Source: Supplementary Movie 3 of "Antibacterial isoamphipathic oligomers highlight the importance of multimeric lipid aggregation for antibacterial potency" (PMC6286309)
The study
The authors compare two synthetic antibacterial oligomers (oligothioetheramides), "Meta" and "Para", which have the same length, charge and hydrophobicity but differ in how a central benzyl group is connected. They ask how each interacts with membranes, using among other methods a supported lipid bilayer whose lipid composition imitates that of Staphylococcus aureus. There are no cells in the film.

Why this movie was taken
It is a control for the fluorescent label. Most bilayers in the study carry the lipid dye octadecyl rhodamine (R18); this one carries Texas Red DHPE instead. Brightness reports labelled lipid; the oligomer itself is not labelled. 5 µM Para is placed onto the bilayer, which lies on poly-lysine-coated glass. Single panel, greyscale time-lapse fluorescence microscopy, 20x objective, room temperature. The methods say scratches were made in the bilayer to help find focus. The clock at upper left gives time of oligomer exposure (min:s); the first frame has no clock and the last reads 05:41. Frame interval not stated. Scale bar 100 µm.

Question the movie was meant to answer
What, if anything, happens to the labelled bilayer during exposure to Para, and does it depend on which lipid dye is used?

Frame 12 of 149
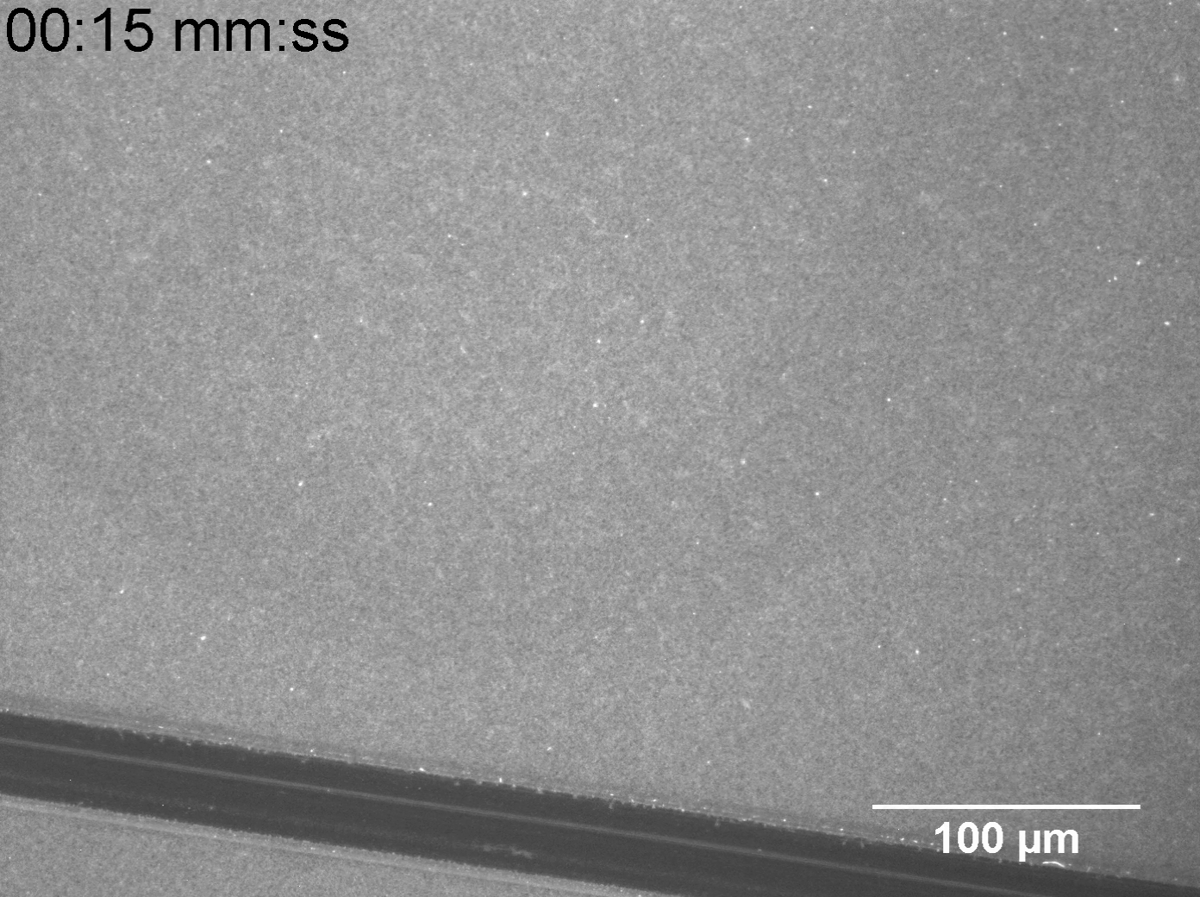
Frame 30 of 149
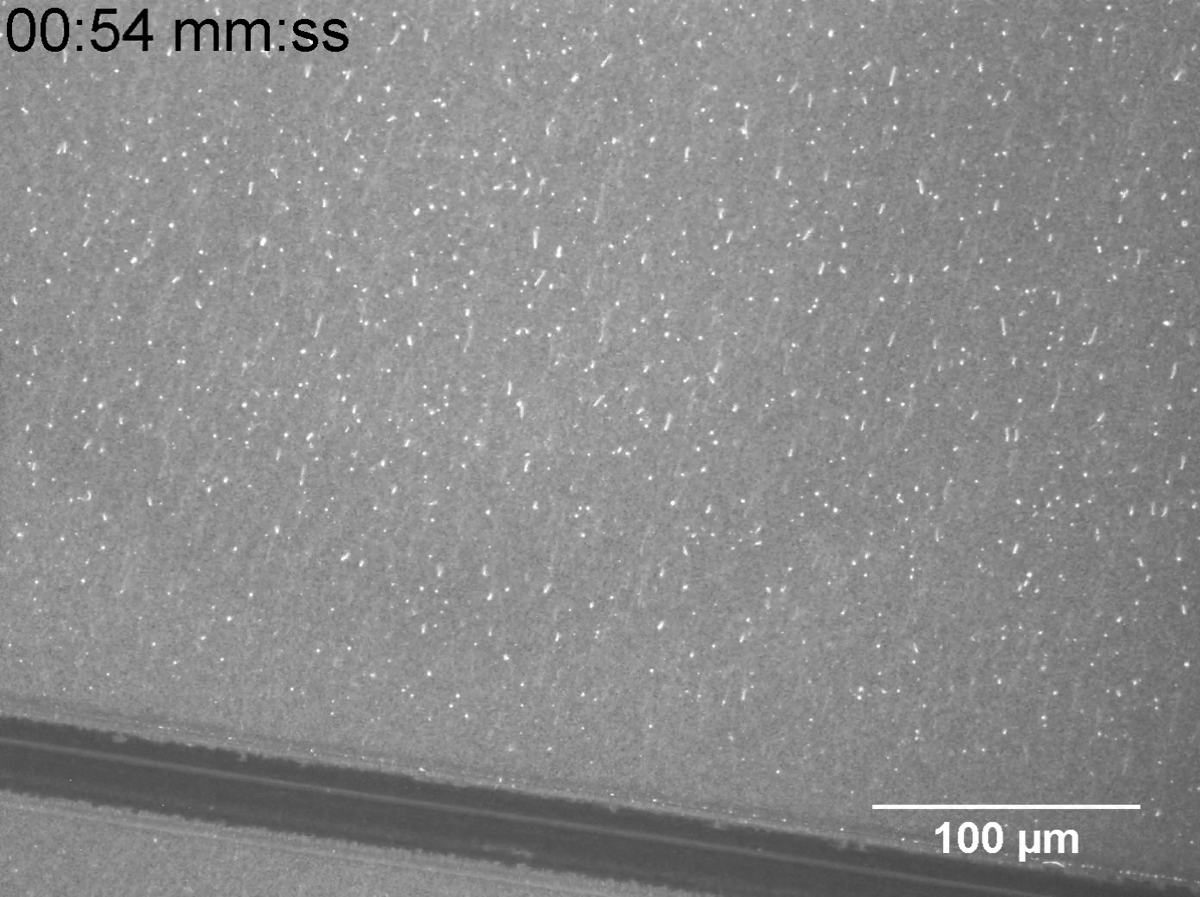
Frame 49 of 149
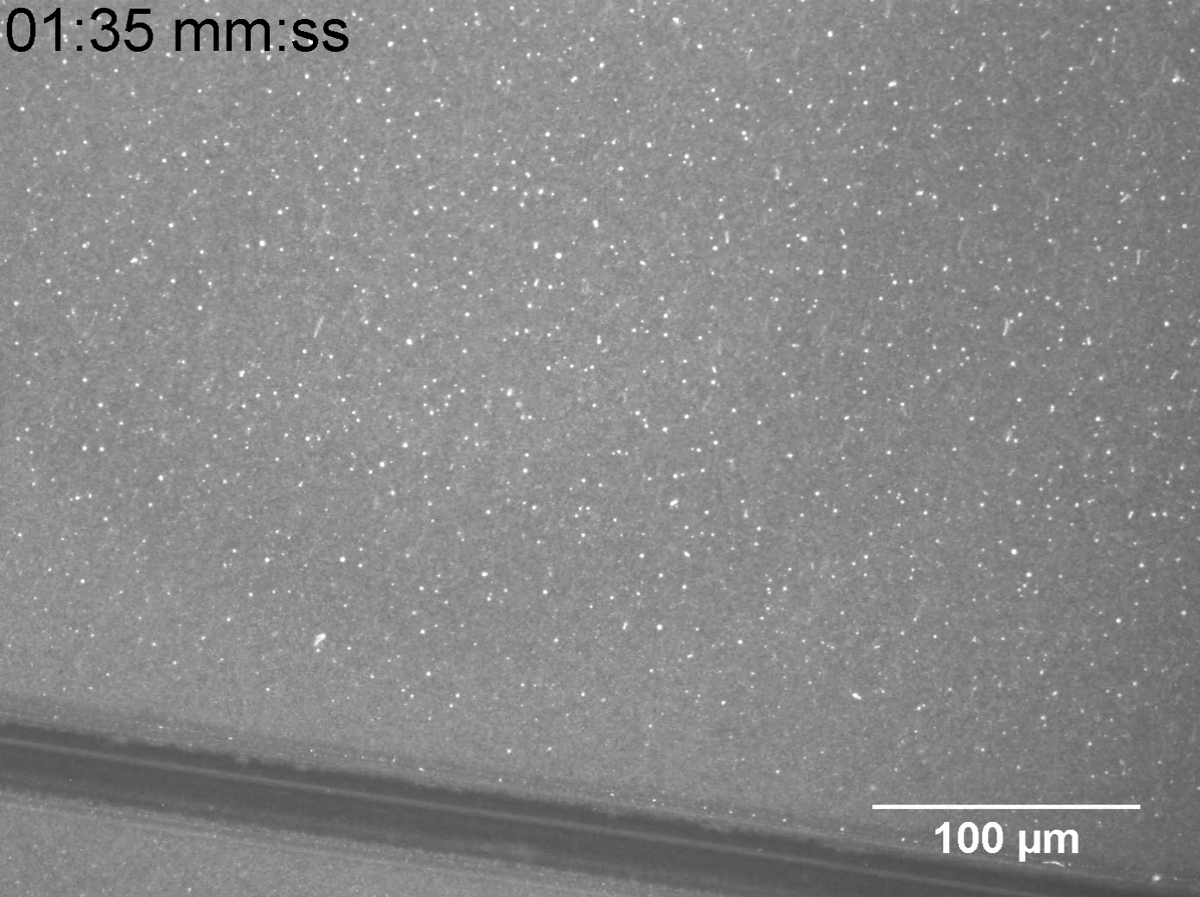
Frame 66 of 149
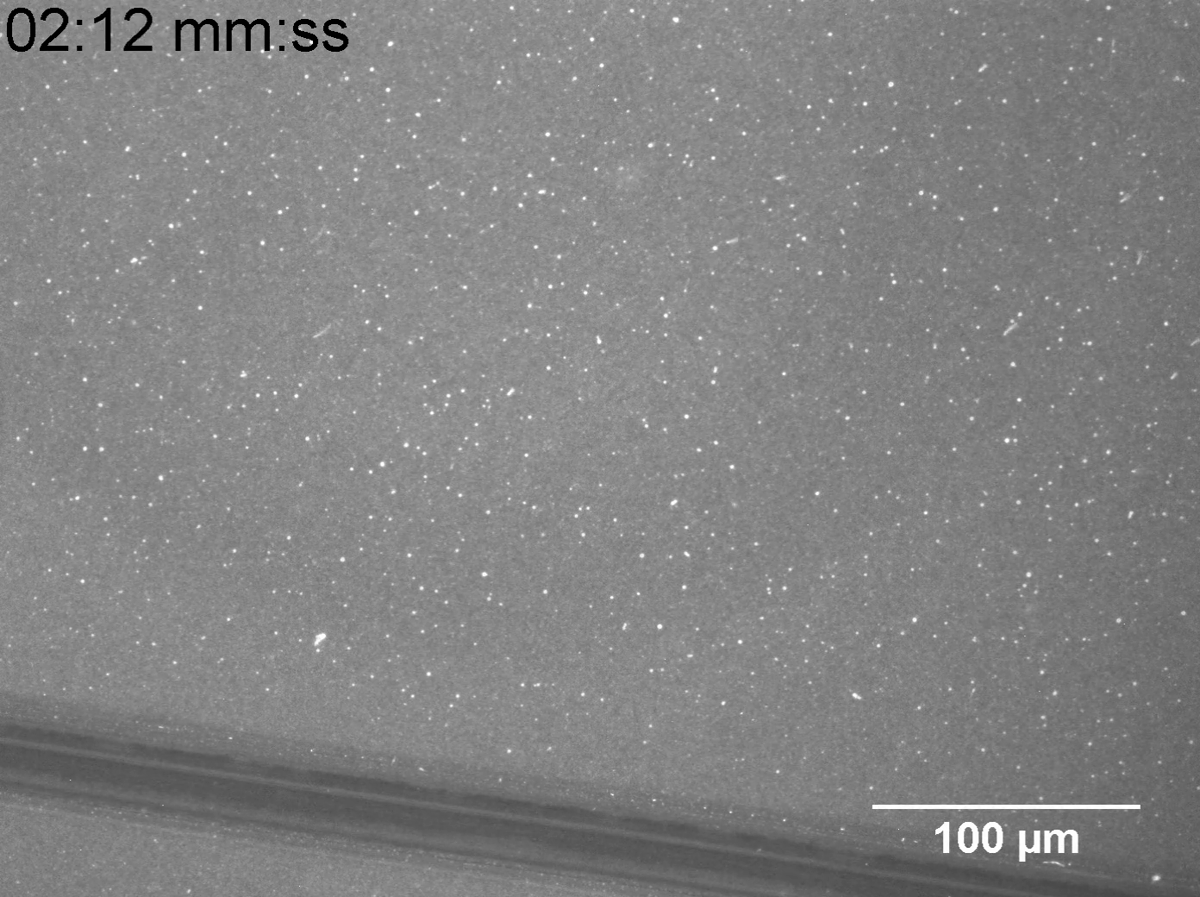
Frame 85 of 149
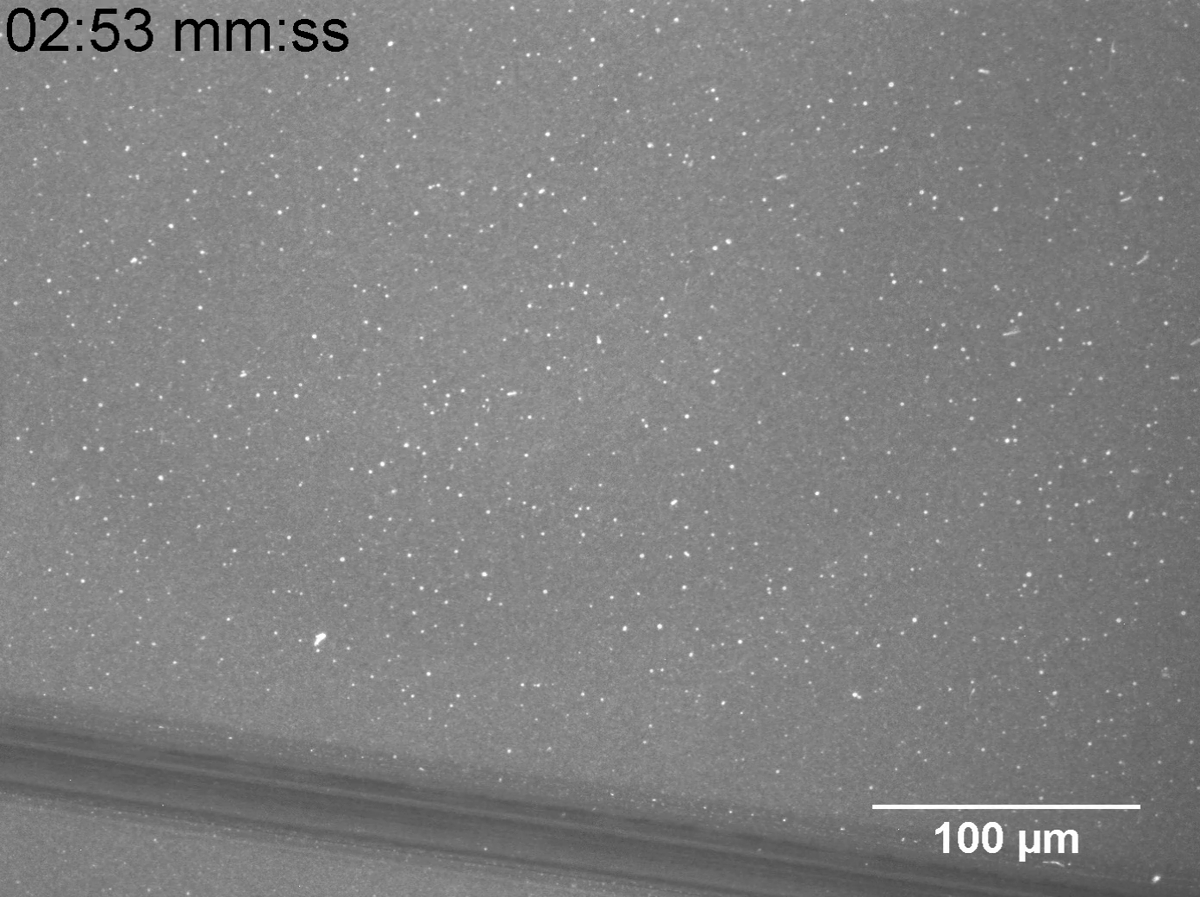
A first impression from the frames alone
The lipid-poor scratch gains label until it nearly matches the sheet. Seen: the gap is sharply dark, with a clear thin labelled strip, up to about 0:26. It then brightens progressively, and by 3:22 to 5:41 it is only slightly darker than the sheet and the strip is no longer distinct. The sheet dims slightly over the same period. Before exposure the edges were stationary. Known: on poly-lysine glass an anionic bilayer edge is normally held in place, and extraction alone would darken the sheet without brightening bare glass. Inference: Para may loosen lipid from polylysine so that a thin, perhaps monolayer-like, film spreads, or lipid shed into solution may redeposit on free glass. Either would mean Para moves lipid well beyond the visible buds. Haze from suspended lipid may contribute but should not erase the gap structure selectively.

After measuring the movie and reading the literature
Membrane edges creep in and fill a scratch
In all three films, after an antibacterial oligomer was added, the cut edges of an artificial bacterial membrane crept onto the bare scratch and partly or wholly covered it while the membrane was shedding lipid clumps; whether the oligomer caused this is untested, because there is no oligomer-free film.

No film without oligomer exists, so the cause cannot be tested; what follows separates the seen from the inferred.

Seen: the scratch gains label, and the first reader, working from stills, missed how. In the Texas Red film both edges are straight and still before addition, turn ragged from about 0:08, and creep inwards 4.1 and 3.4 um by 1:41. Newly covered glass matches the adjoining margin (0.94-1.10), which argues for bilayer rather than monolayer, although it is only 0.66-0.84 of the distant sheet.

Later the remaining gap brightens diffusely: centre 72-75 to 103 grey levels, sheet 168 to 132, strip contrast 25.7 to 3.6. The darkest groove also rises by 20, so haze may supply most of the gap-centre rise; other gap regions gain 7-13 beyond it. Haze alone fails: a light flash at frames 4-5 lifted everything by about 21 levels without changing contrast, whereas contrast later falls from 93 to 29.

Edge advance and filling occur in 3 of 3 films, one scratch each: two with Para, one with Meta, with two dyes. The timing does not repeat. With Para and R18 the edges hold still until about 0:46 and close by 1:46; with Meta the gap first widens slightly, starts closing at about 1:24 and is gone by 3:10. The delay argues against pipetting as the trigger, but also against a simple, immediate response to binding. In both R18 films filled ground ends brighter than the sheet, which suits redeposition or thicker lipid as a contributor.

Inferred: the free edge spreads (0.8), perhaps because oligomer enlarges the membrane or loosens its hold on polylysine (0.5); spontaneous healing remains open (0.3). Sheet dimming must not be read as extraction, since the paper measured only 1-2.5%.

The paper treats scratches as a focusing aid. Supplementary Figs 14-15 show the end states without comment, and the model in Fig. 5 has binding, aggregates and loss but no spreading. The nearest opened work, PMC8465339, shows peptide-made defects refilling over hours; PMC10672887 shows small voids resealing; Pep-1 mostly erodes edges. What remains new is micrometre-scale closure of a pre-made scratch in minutes. A buffer-only film, solution exchange and bleaching within the filled gap would settle it.

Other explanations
1) Haze alone: for, uniform floor rise of about 8 (f17-22) and 20 in the darkest groove; against, additive light keeps contrast (f4-5), edges move sideways in 3 of 3, strip contrast is lost. Sole cause 0.05; contributor to the late gap-centre rise 0.8.
2) Redeposition of shed lipid on exposed glass: for, late graded filling, filled scratch brighter than the sheet in Movie 1 (f150: 142 against 112) and locally in Movie 2 (f154: 73 against 57), delayed onset in 2 of 3; against, early filling starts at edges. Contributor 0.5, main cause 0.2. The paper's few to no aggregates re-adsorb statement concerns the mobile bilayer, not bare polylysine.
3) Spontaneous healing, or a salt/flow effect of adding liquid: for, no control, very short baseline, onset varies 8 s to 80 s between films; against, still edges before addition in the main film and late onset in two. 0.3.
4) Monolayer spreading (first reader's option): disfavoured at the fronts by brightness in 3 of 3; still possible for the dim late film. 0.15.
5) Bleaching, quenching or dye transfer: explains part of sheet dimming, not moving edges. Main cause 0.05. Sheet contrast falls about 60% while the paper measured 1-2.5% lipid extraction, so dimming is not evidence of extraction.
6) Focus or drift: excluded for the main film; not measured in Movies 1 and 2. Movie 1 drifts between f1 and f4.

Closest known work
Nearest opened: PMC8465339 (passages): AFM of PC bilayers; with indolicidin and alamethicin lipids shift at patch perimeters and some peptide-made defects fill in over hours to bilayer height. Same: antimicrobial, edge motion, refilling. Left as new: micrometre-scale closure (scratch gaps about 9-32 um wide) of a pre-made scratch, on polylysine, in minutes, with synthetic oligomers.
PMC10672887 (opened, passages): CM15-made voids reseal within 38-46 min; small peptide-made defects.
PMC12735085 (opened, passages): Pep-1 mainly erodes patch edges (opposite direction); says a free boundary can expand to relieve stress.
PMC5064453 (opened, passages): toxin aggregates and holes, no refilling in passages read.
PMC11869362 (abstract opening only): bilayer expansion during vesicle deposition, no antimicrobial.
PMC6286309 (source, opened): same films, edge motion not reported.
From memory, untested: alpha-synuclein lateral expansion of supported bilayers and protegrin edge fingering; not returned by checks.

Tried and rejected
Rejected: haze as sole cause (light flash and groove subtraction); defocus and drift in the main film; display rescaling (sheet and gap change in opposite directions); monolayer at the fronts. Withdrawn from my first draft: that edges creep within seconds in all films (true only in the main film; Movies 1 and 2 start at about 80 s and 50 s) and that onset coincides with bud onset (fails in Movie 1). Limits: camera offset unknown, so only differences are used; Movie 2 changes display level at f6 and clips the gap near zero until about f17; scratches differ in depth and width, so Meta and Para speeds cannot be compared.

